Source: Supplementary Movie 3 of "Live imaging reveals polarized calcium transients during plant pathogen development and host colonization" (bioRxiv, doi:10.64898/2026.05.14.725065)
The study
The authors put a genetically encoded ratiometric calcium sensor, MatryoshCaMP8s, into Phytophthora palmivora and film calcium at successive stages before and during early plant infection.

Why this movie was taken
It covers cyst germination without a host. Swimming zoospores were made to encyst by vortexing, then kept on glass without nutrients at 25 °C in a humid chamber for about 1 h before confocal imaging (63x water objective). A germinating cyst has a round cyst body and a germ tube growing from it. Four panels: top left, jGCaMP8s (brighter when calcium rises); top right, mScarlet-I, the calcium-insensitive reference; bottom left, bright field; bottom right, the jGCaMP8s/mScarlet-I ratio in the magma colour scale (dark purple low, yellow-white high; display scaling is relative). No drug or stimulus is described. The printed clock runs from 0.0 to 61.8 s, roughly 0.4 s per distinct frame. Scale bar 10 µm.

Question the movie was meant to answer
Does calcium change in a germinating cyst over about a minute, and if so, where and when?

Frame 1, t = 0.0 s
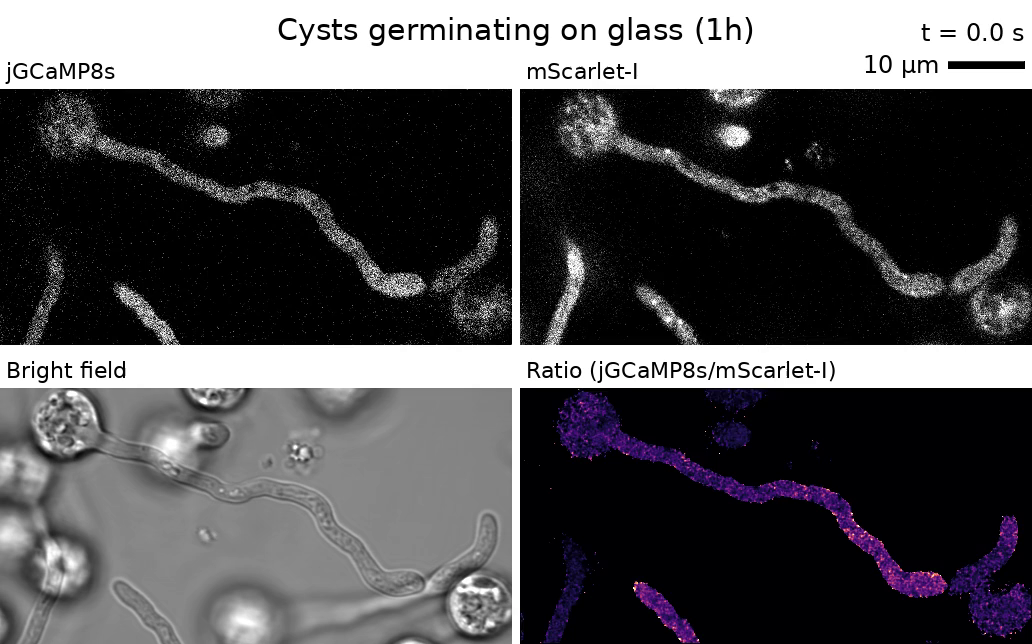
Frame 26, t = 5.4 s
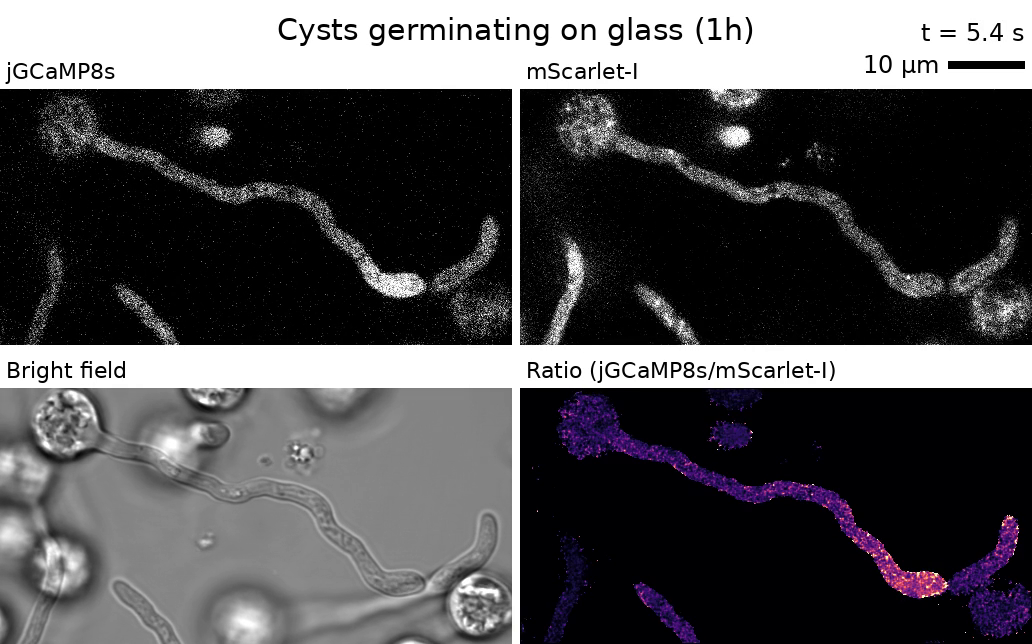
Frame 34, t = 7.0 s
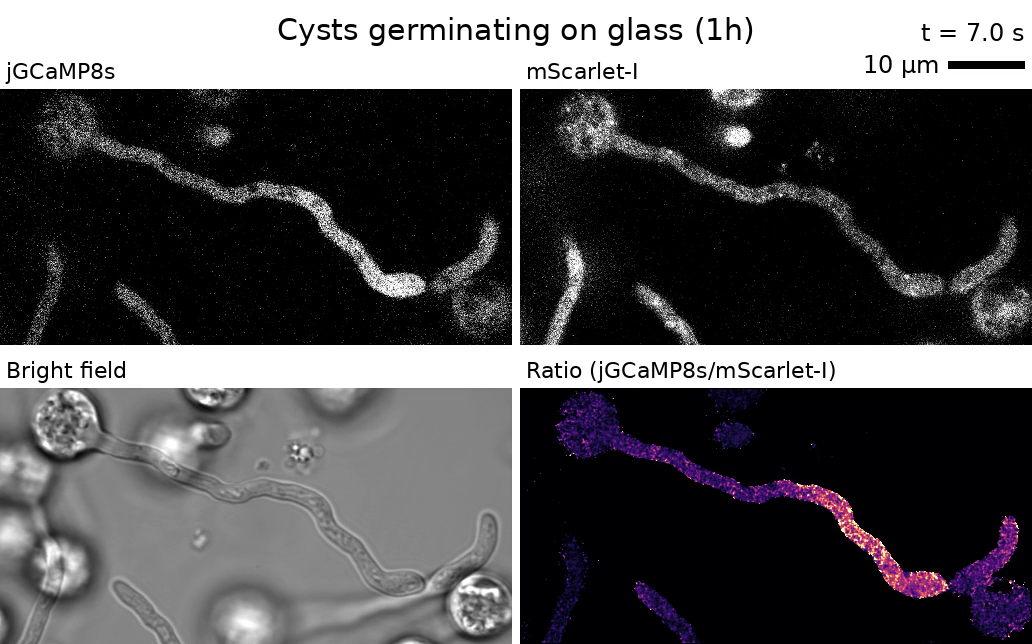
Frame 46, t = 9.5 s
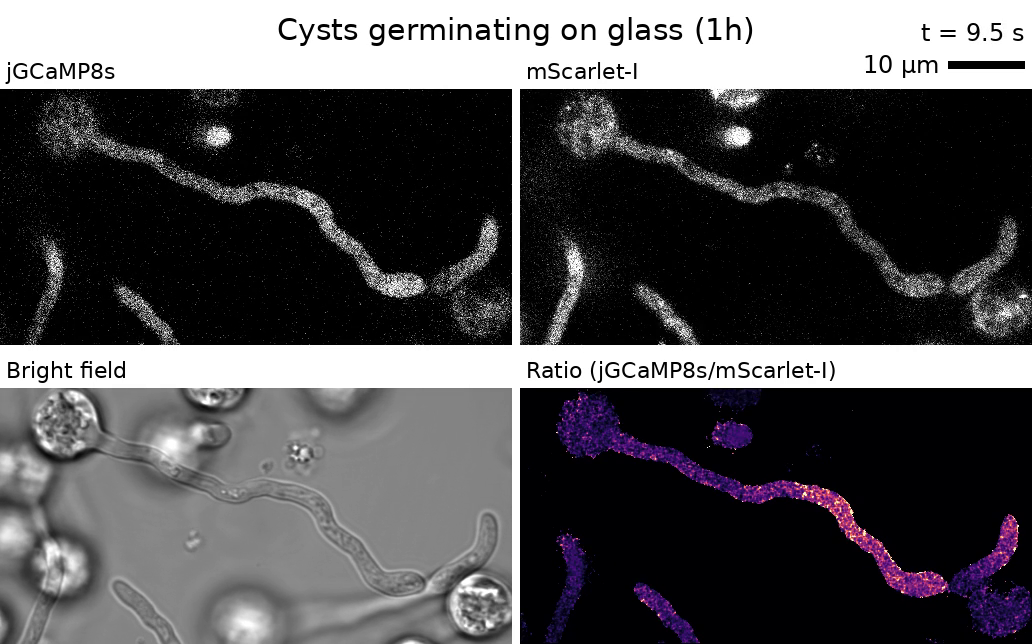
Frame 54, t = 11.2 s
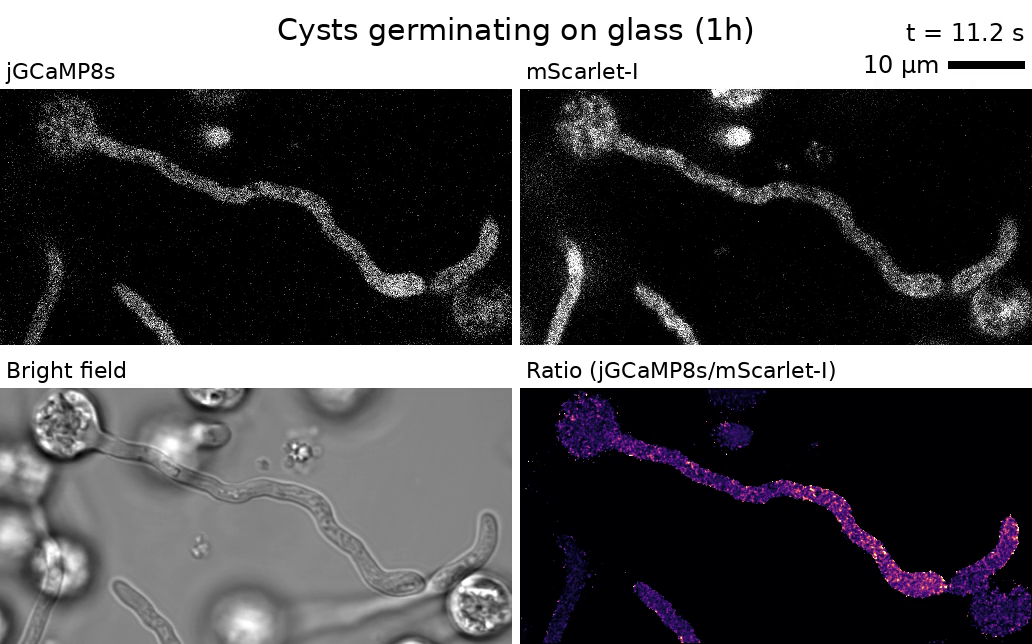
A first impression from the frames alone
Unprovoked apical calcium rise that becomes a tip-to-base wave. Seen: the swelling climbs to 5.4 s, then a strong front covers about 15-20 µm by 7.0 s (roughly 10-13 µm/s). jGCaMP8s brightens and mScarlet-I does not. A similar full wave follows the 44 s apical rise. No host, nutrient or drug is described. Established: simple diffusion slows and weakens with distance. Inference: the front is regenerated by calcium-triggered store release or membrane channels. The wave carries the tip state to subapical cytoplasm, which a static tip-high gradient would not do.

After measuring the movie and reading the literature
Fast calcium waves run along germ tubes
In one germinating spore of a plant pathogen, three of seven main calcium events began at the swollen tip and ran back along the tube at about 10-12 micrometres per second, stopping about halfway; the paper already reports these waves, but its quoted speed appears to join two separate events, and other events begin below the tip.

A Phytophthora palmivora germling on glass, with no described stimulus, sends calcium waves back along its germ tube. The first reader saw this correctly. The calcium channel reaches half its rise at 4.5 s at the swollen tip and 7.0 s at 24 µm, about 10-11 µm/s, while the reference protein stays flat as the front passes. Three of seven main events in this germling start at the tip; all three average 10-12 µm/s, and two of them travel past 20 µm.

Is the wave regenerated along the way? Nothing in this movie can test the cause: no drug, calcium removal or low-light control exists. The indirect evidence leans that way but is weaker than I first wrote. Steady speed is preferred in two of three tip-origin events (91% and 95% of resamples). In the flagged event itself it is undecided (41%), and the front may slow from 14 to 9 µm/s. A simple model of calcium diffusing from the tip fits poorly in both events tried, though the tip trace driving it is partly clipped. The larger rise away from the tip is no evidence, because 16% of swelling pixels are clipped at the peak.

The stronger point is where events begin. At 18 s only the stretch 12-25 µm fires. At 30 s calcium rises at 14.6 µm while the tip is still at its trough, then spreads both ways. At 47 s an event begins near 36 µm. In two of three other germ tubes in view, some events reach the tip last, although only about 10 µm of each is visible and the delays are two frames or less. So the wave need not report the tip's state. It is also not tip-to-base: the tip waves end by about 26 µm and the cyst body shows no event.

The source paper already plots and describes the phenomenon. Fig. 7 is this germling, with this event marked, and the Discussion proposes the tip as a source of long-range signals. Its speed of about 3 µm/s pairs a tip peak at 26.5 s with a mid-tube peak at 34.4 s. My kymograph indicates these are different events: the first halts near 13 µm and fades, the second starts below the tip. The second spreads baseward at only about 2.5 µm/s, so speed is not uniform.

The nearest other work, in Aspergillus fumigatus under calcium stress, describes tip-origin and bidirectional subapical waves at 4.1 ± 2.1 µm/s. What remains new is modest: a corrected speed and a wider set of start sites, from one movie. The other two movies have no germ tubes.

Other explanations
1. Passive calcium diffusion from the tip, about 10%: against, the poor model fit and the 30 s start below the tip; for, the flagged event's timing alone does not exclude slowing.
2. Spread of another messenger, or electrical depolarisation opening channels in sequence, about 20%: not excluded; calcium need not be the propagating agent.
3. Focus, movement or flow, under 3%: front-aligned mScarlet-I is flat.
4. Bleaching or display scaling, under 2% for the fronts, which are in the jGCaMP8s panel itself. But mScarlet-I in the tube falls to about 0.55, so the rising baseline ratio and part of the late ratio brightness are bleaching.
5. Laser light provoking or adding to activity, about 15-20% as a contributor, overlapping the others: base-tube activity appears only after about 43 s; no low-light control. 'Unprovoked' means only that no stimulus is described.
6. Triggering by the adjacent germling, under 5%: both fired near 5-6 s, but correlation over the movie is 0.008, matched or exceeded by 43% of shifts.

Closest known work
The source preprint (opened): same germling and wave; differs in speed and in describing tip origin only.
PMC7617832, Aspergillus fumigatus GCaMP (opened): 12 waves at 4.1 ± 2.1 µm/s, 2 of them in germ tubes; waves more often from tips in older germlings; bidirectional waves common from subapical foci; no coordination between germlings. Differs: a true fungus under 200 mM CaCl2. It cites Kim et al. 2012 on Magnaporthe and Fusarium (not opened).
PMC4820453, oomycete calcium review (keyword passages): tip calcium gradient in Saprolegnia; no matching wave in those passages.
PMC9187236 and PMC5322657: search results only, not opened.
Left as new: the corrected speed for this germling, and starts below the tip in an oomycete with no described stimulus.

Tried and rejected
Constant speed for the flagged event: first fit favoured it, robustness test did not, so dropped for that event. Amplitude growth with distance: dropped because the tip is clipped. Neighbour synchrony: rejected. Focus change: rejected. Tip-driven diffusion: poor fit in 2 of 2.
Automated start site for the 30 s event was ambiguous (10/50/90%: 2.9/10.7/14.6 µm) because the tip had not returned to baseline; the change from the 29 s trough resolves it. One-way fits to the 30 and 52 s events gave meaningless speeds (34 and 134 µm/s) and quadratic was slightly better there (5.3 v 6.2; 0.346 v 0.361); those events do not run one way from the tip. Tip-ward onset differences in other tubes are 0.6-0.8 s, 1.5-2 frames, and come from short visible stretches. Single-segment mScarlet-I maxima reach 0.26-0.43, read as noise extremes because the aligned average is flat.

